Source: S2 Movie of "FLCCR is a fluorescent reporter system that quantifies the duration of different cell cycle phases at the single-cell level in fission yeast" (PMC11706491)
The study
The authors build a four-marker fluorescent reporter strain of fission yeast (Schizosaccharomyces pombe), film unsynchronised cells and time the cell cycle phases in single cells, in wild type and in mutants.

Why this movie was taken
It tests the reporter in a rep2Δ mutant. Rep2 activates MBF and promotes START, the commitment to a new cycle at the end of G1. Nuclear magenta is mCherry-Pcn1 (punctate during S phase); magenta at the cell outline is mCherry-RitC (membrane). Cyan is Sid2-GFP (spindle pole body and division site). Green is SynCut3-mTagBFP2 (nuclear in mitosis, cytoplasmic in S and G2). Cells grow in minimal medium (EMM) at 30°C. Single panel; each frame is a maximum projection through 3 µm (0.75 µm steps), every 3 min for 10 h, with a printed clock. Scale bar 10 µm.

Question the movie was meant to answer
How do cells without Rep2 move through the cell cycle, and how long do they spend in each phase?

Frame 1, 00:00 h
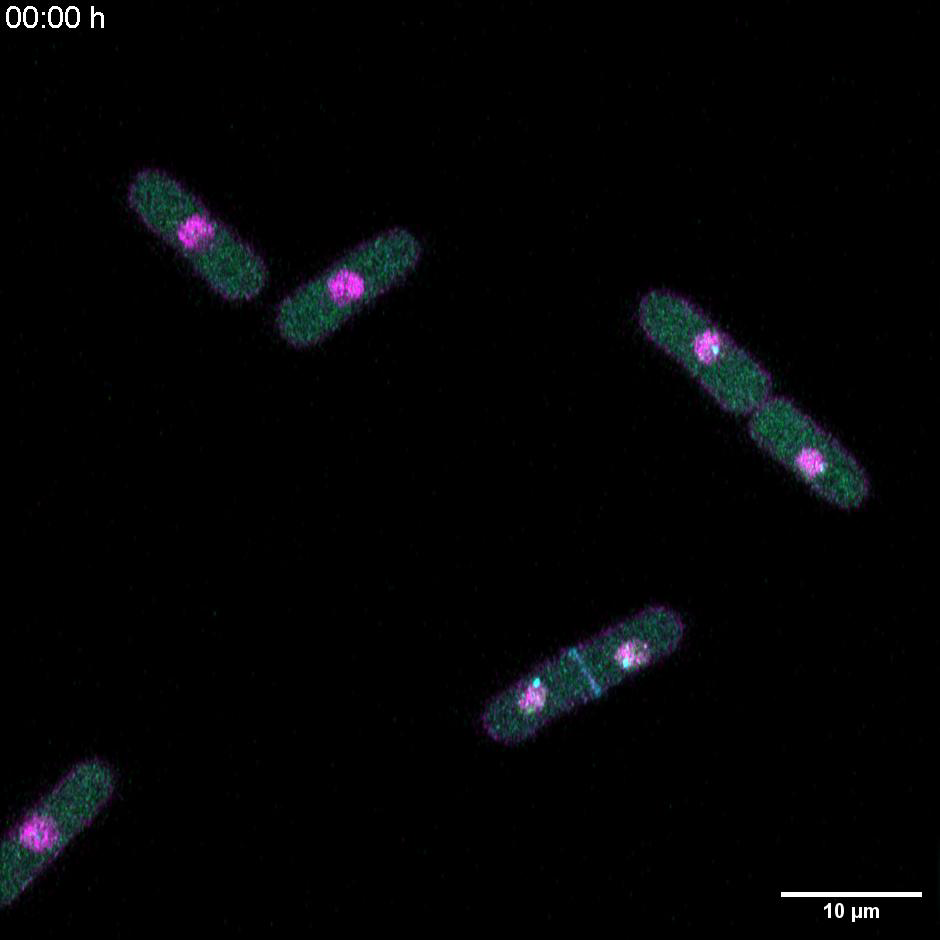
These fission yeast cells grow as rods and divide across the middle, and the four markers let each cell's phase be read directly. Mitosis brings SynCut3 into the nucleus. Sid2, the kinase that triggers cytokinesis, sits on the spindle pole bodies and then at the division site. Pcn1 (PCNA), the replication clamp, gathers into foci during S phase. RitC outlines the membrane, so it can show when daughters are sealed apart. In wild-type fission yeast G1 is brief, S phase overlaps septation, and most of the cycle is G2. Rep2 helps MBF switch on genes needed for replication, so its loss might delay START and lengthen G1, perhaps pushing S phase past cell separation.

The population is unsynchronised. The two neighbouring single cells are probably in G2: each has one nucleus with fairly even Pcn1, cytoplasmic SynCut3 and no distinct Sid2 spot. The septating cell has finished nuclear division, with Sid2 on both poles and in a line between the daughters. Its nuclei have uneven Pcn1, but overlap with residual nuclear SynCut3 could contribute, so a single frame cannot separate G1 from early S. The end-to-end pair are probably recent sisters, each with a Sid2 spot beside a mostly even Pcn1 nucleus.

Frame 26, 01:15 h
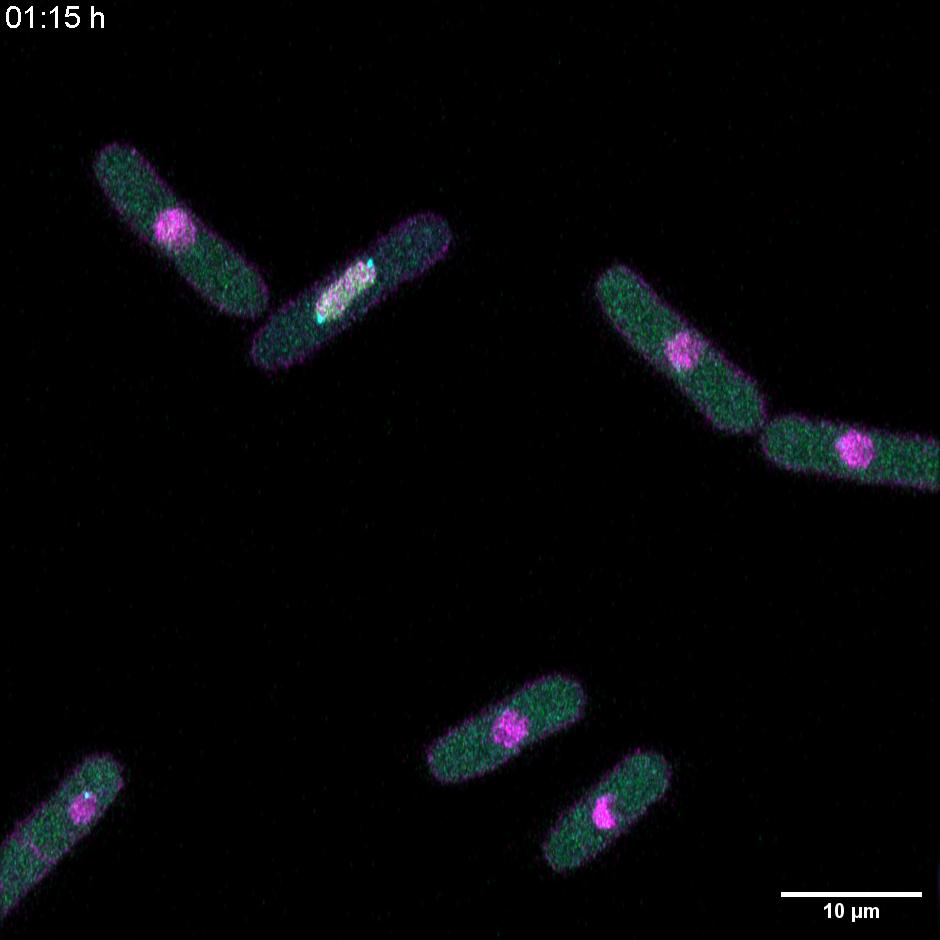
The septating cell's daughters now suggest that START is late without Rep2. Sid2 leaves the division site by 00:12, RitC marks the new membrane, and the daughters look separate by 00:24. Yet Pcn1 stays fairly even in their nuclei until at least 00:36, so the patchiness at 00:00 was probably residual SynCut3 rather than early S. Only from about 00:51–01:03 does Pcn1 concentrate, and one sister now holds it in a bright crescent, probably on replicating chromatin. The other has largely evened out after a briefer concentration, so sisters differ in timing. S phase thus seems to follow separation instead of overlapping septation.

Mitosis and cytokinesis remain brisk. The edge cell imports SynCut3 by 00:36 and has a RitC-marked septum by 01:15. One presumed G2 cell is now in anaphase, with Sid2 poles at both ends of its stretched, SynCut3-rich nucleus. Its neighbour and the end-to-end pair, now without Sid2 spots, elongate, probably in G2.

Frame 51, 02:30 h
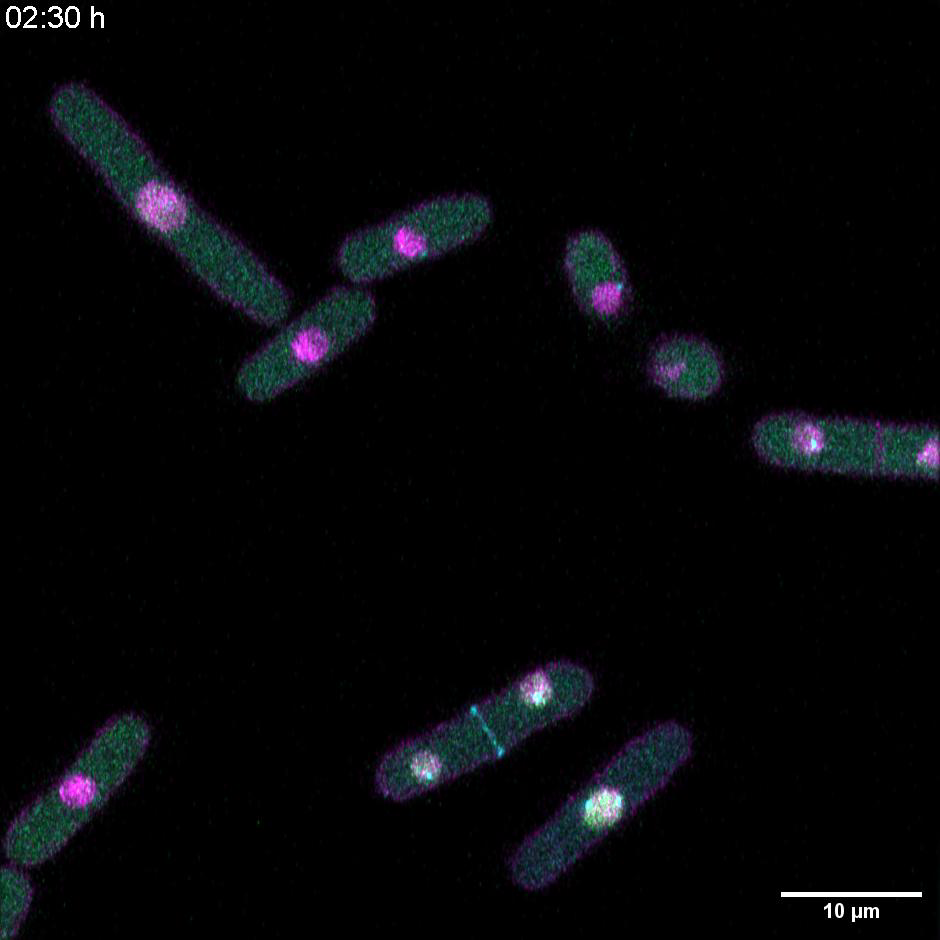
The late-S pattern repeats: these daughters separate first and concentrate Pcn1 afterwards, which fits delayed START without Rep2. The edge cell's visible daughter is apart by 01:27, but its Pcn1 turns bright and clustered only from about 01:57. The anaphase cell's daughters look separate by 01:54, and their Pcn1 strengthens from about 02:06 in one and by 02:18–02:30 in the other.

The first sister pair suggests a compensating short G2. After replicating around 01:00, both cells elongate; one imports SynCut3 by 02:12–02:18 and already has two nuclei and a Sid2 line at 02:30, when its sister is entering mitosis. A late S probably leaves them near division size with little G2 growth still needed.

The end-to-end pair, confirmed as G2, divide about half an hour apart. The daughters of the first now tilt, so faint Pcn1 in the round one is not a phase cue. The remaining G2 cell reaches about 23 µm with one enlarged nucleus. Its nuclear SynCut3 has crept up from about 1.4 times the cytoplasm at the start to 3.4 times, where most G2 cells stay near 1.3–1.6 until they import abruptly. CDK activity therefore seems to be rising partway without triggering mitosis, cause unknown.

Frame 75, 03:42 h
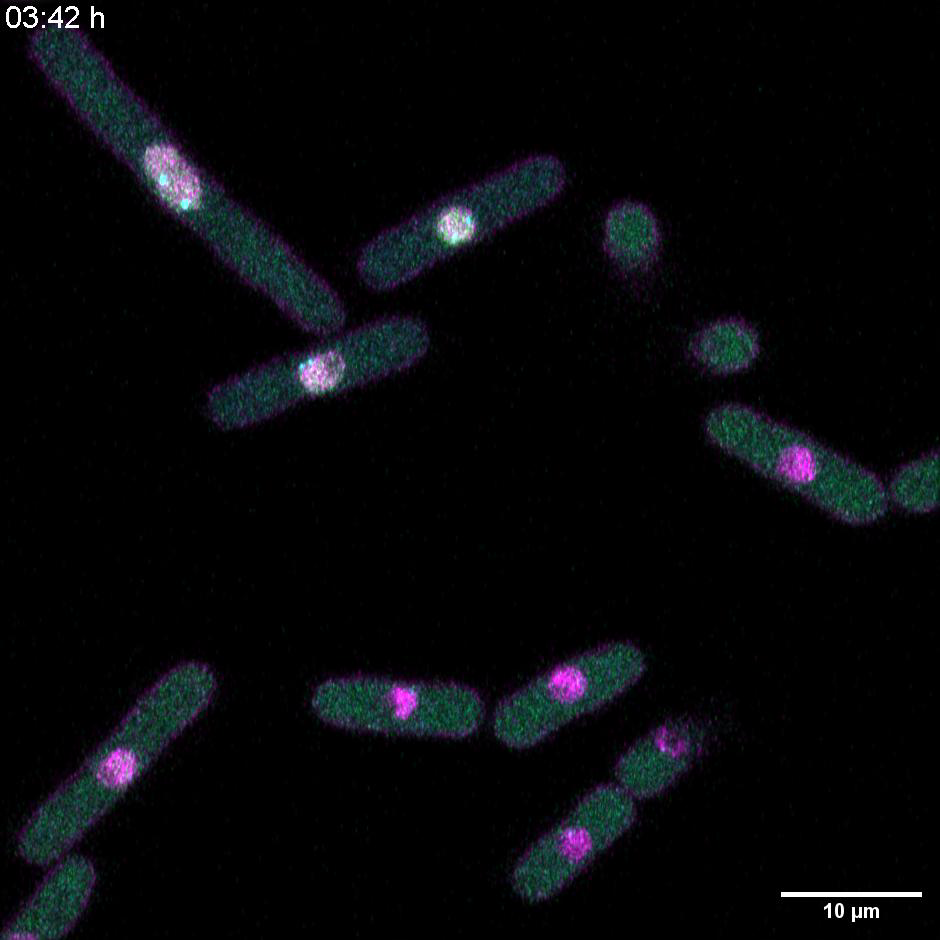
The short-G2 idea gains support: another sister pair, whose Pcn1 brightened between about 02:06 and 02:30, imports SynCut3 by 03:42 with Sid2 back at the nuclei. Roughly 70–95 minutes therefore separate visible replication from mitosis, as in the first pair. Both are about 16 µm long, consistent with a late S phase using up time when cells would otherwise be growing in G2.

The late-S order also recurs. The cell septating at 02:30 loses its Sid2 line by 02:54, and its daughters separate by 03:06. Pcn1 intensifies in one at about 03:18 and in the other only by 03:42. The next cell's daughters are apart by 03:18; one now tilts, so its Pcn1 arc is not a safe S-phase cue.

The very long cell, now about 30 µm, finally enters mitosis, with nuclear SynCut3 and two Sid2 spots. Sid2 has marked its nucleus since 02:54, so entry was probably slow rather than blocked. The two upended daughters have lost their nuclei from the imaged depth and cannot be staged.

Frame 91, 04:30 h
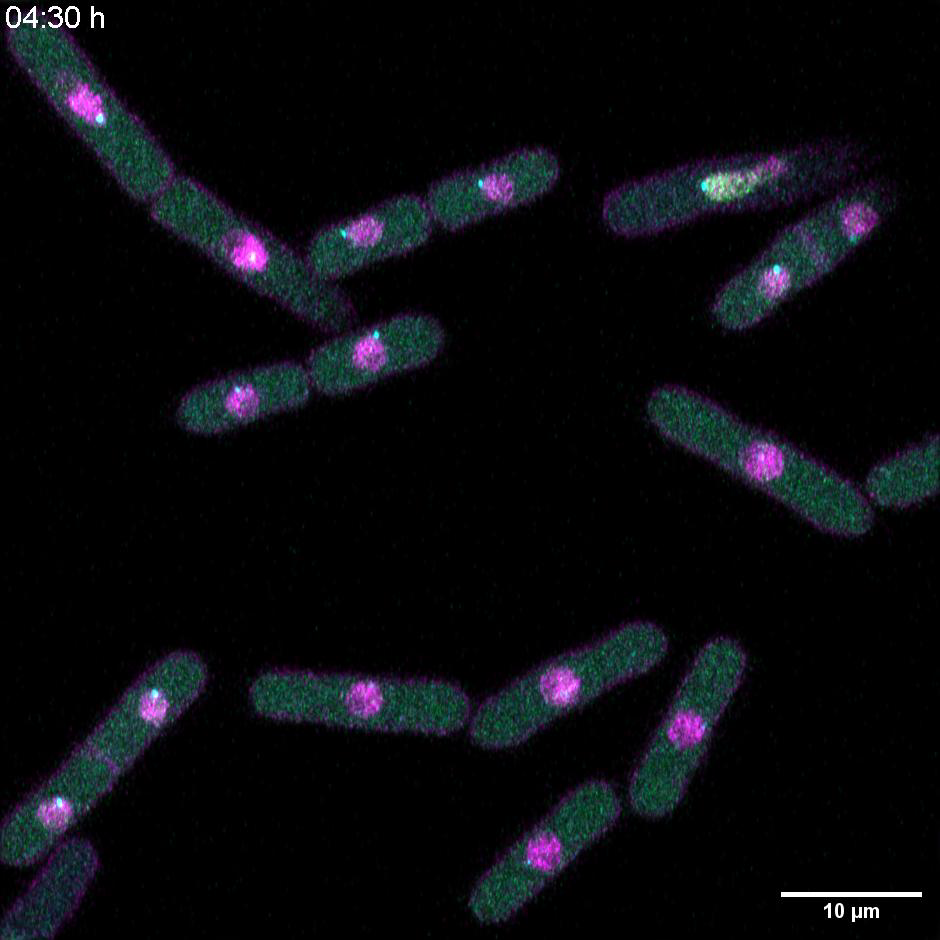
Without Rep2, START appears to be delayed most in small cells. Three cells reach anaphase together by 03:51, have divided their nuclei by 03:57, carry Sid2 across the middle by 04:06 and a RitC-marked septum by 04:15, yet their daughters then differ. The very long cell's daughters, each about 16 µm, concentrate Pcn1 while still joined at the septum, one by 04:21 and the other by 04:24, so replication has probably begun. The two ordinary pairs, under 10 µm per daughter, already look separated but keep dimmer, fairly even Pcn1, consistent with G1. Large daughters probably carry enough START activators to offset weak MBF in part, so the separation-before-S order in earlier notes is not absolute. The offset is incomplete: in this study's wild-type movie Pcn1 concentrates about 9 minutes after nuclear division, against 25–30 minutes here.

Elsewhere, the middle pair's clustered Pcn1 has evened out and both cells elongate, fitting passage from S into G2. Mitosis stays brisk: the left-hand cell, with SynCut3 nuclear by 03:51, is septated now. The upended cells lie flat again; one has septated and the other is in anaphase, but their S phases went unseen.

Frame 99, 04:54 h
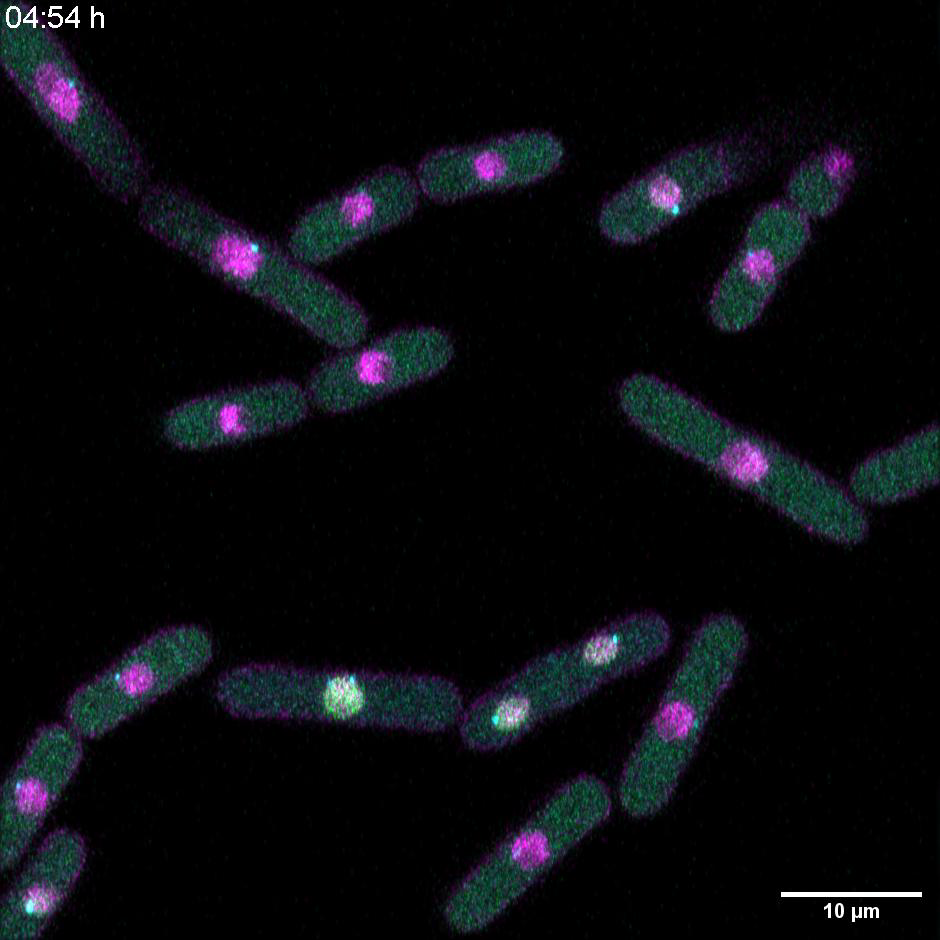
The ordinary-sized daughters now enter S phase, strengthening the case that START comes later in small cells. They divided their nuclei when the very long cell did, yet Pcn1 concentrates on part of the nucleus only around 04:36–04:39 in the lower pair, and from about 04:36–04:39 in one and 04:48 in the other of the upper pair. That is about 12–27 minutes after it did in the large daughters, with sisters again differing. Their Sid2 spots fade at about this stage, so the cytokinesis signal is dying away around the time replication becomes visible. The large daughters' Pcn1 remains bright but spreads more broadly, perhaps as replication finishes.

Mitosis remains fast: one central sister imports SynCut3 from 04:39–04:42, stretches its nucleus by 04:51 and has two nuclei at 04:54, while the other starts importing by 04:51. The anaphase cell at upper right carries Sid2 across its middle from about 04:39 to 04:45. The neighbouring septated cell and the left-hand one now separate with fairly even Pcn1, consistent with G1 outlasting cytokinesis.

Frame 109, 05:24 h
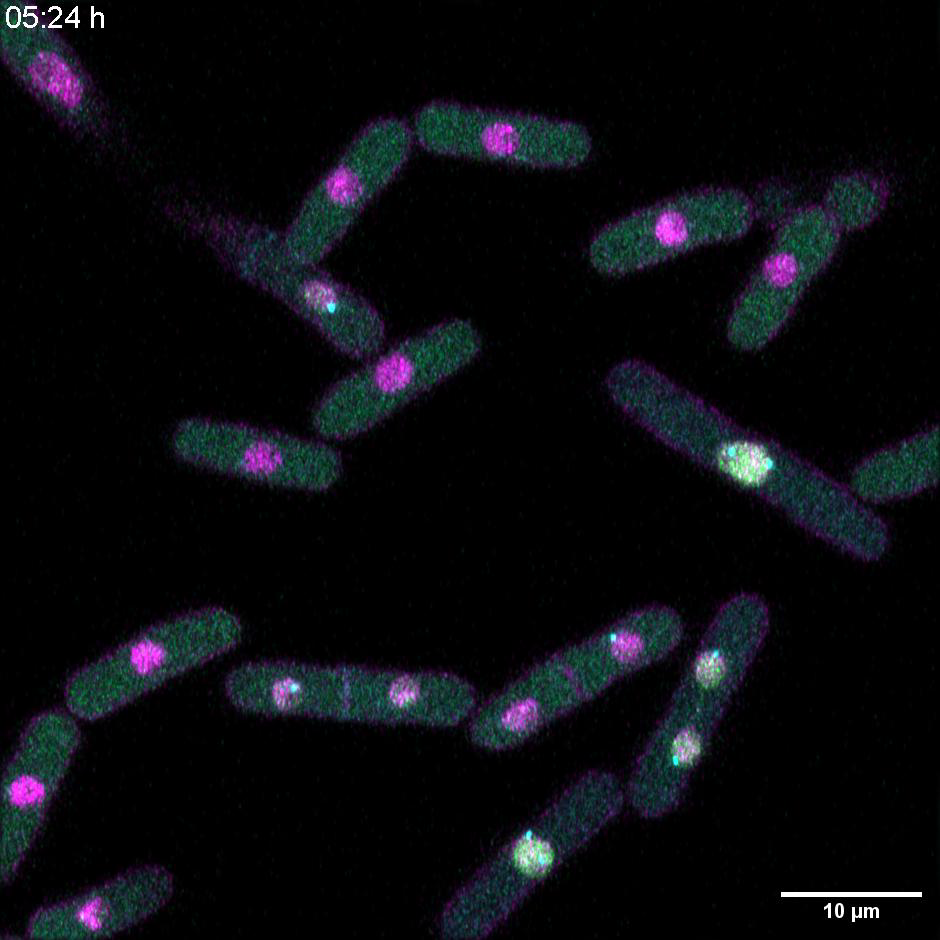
Large size appears to shorten G2 as well as advance START. One of the very long cell's daughters, whose Pcn1 concentrated by 04:30, imports SynCut3 from about 05:03 to 05:09, roughly 40 minutes after visible replication against 70–95 minutes in the smaller sister pairs. By 05:24 a smaller nucleus with Sid2 lies nearer one end, fitting anaphase, although its partner is hidden as the cell tilts. The cell was probably already above mitotic size when replication ended. Its sister still shows no nuclear SynCut3.

The two ordinary pairs lose their Pcn1 clusters by about 05:15–05:24 and elongate, fitting S-phase exit into G2. The left-hand pair concentrates Pcn1 only around 05:09–05:24, after separating, so late START recurs.

Mitosis stays quick: the lower-right cell goes from SynCut3 import at about 05:12 to two nuclei at 05:24, with its sister just behind. Both central cells now have RitC-marked septa as Sid2 leaves the division site.

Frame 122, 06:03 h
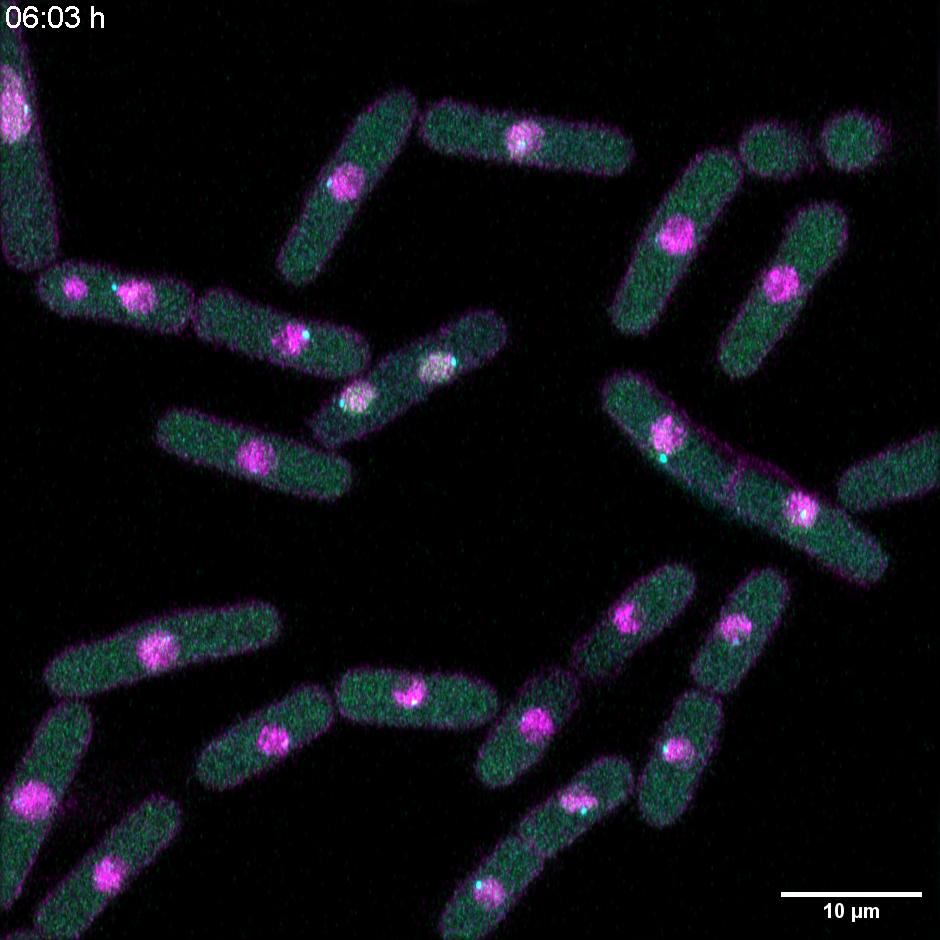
Size again appears to set when START occurs without Rep2. The long right-hand cell, already mitotic, enters anaphase by 05:30 and has two nuclei by 05:36. Its roughly 12 µm daughters gather Pcn1 around 05:57, while still joined at a RitC-marked septum. Smaller daughters at lower right and centre look separated as Pcn1 clusters by 05:51–06:03, though the bottom pair shows it nearer separation, so the order is graded.

Ordinary G2 also repeats: one cell from each pair that began S at 04:42–04:54 imports SynCut3, by 05:51 and 06:03, about 70 minutes later. The first already has two nuclei.

The shorter-G2 claim for large cells now looks weaker, because the very long cell's second daughter gains nuclear SynCut3 only gradually from about 05:36, over an hour after Pcn1 clustering. Its sister, now divided and lying flatter, has one daughter with a second, smaller Pcn1 body. This is possibly a nuclear fragment from faulty chromosome segregation, but tilt hid its origin.

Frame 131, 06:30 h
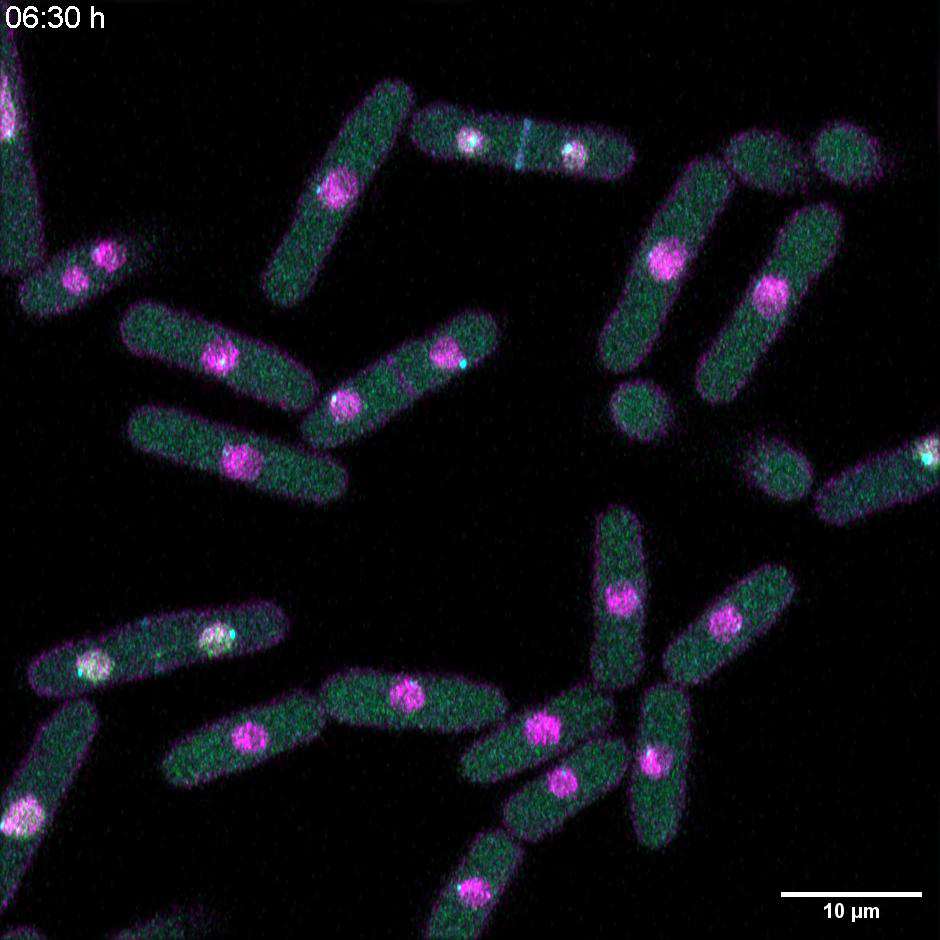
Cells without Rep2 still move quickly once committed to mitosis. The upper cell goes from full SynCut3 import at 06:06–06:12 to two nuclei by 06:18 and a Sid2 line by 06:24. At lower left, SynCut3 import is clear by 06:18, the nucleus stretches by 06:24, and by 06:30 there are two nuclei, with Sid2 beginning to mark the cell middle. Its end-to-end neighbour is now importing SynCut3. The upper cell's sister remains in G2 despite being slightly longer, about 18 µm, so size alone does not time mitotic entry.

S phase is ending in several small daughters. In the lower-middle pair and the upper cell of the lower-right pair, Pcn1 evens out after roughly 25–30 minutes of clustering; the latter's partner remains patchy. The central cell has a RitC-marked septum, but its nuclei keep fairly even Pcn1, consistent with G1.

The cell with two Pcn1 bodies keeps both, so a segregation fault remains possible. Its sister, born of the same division, tilts away at 06:21–06:24 and lies flat again by 06:30 with a single nucleus, as the upper cell of the left-hand pair. The long right-hand cell's daughters tilt as they part, hiding their nuclei.

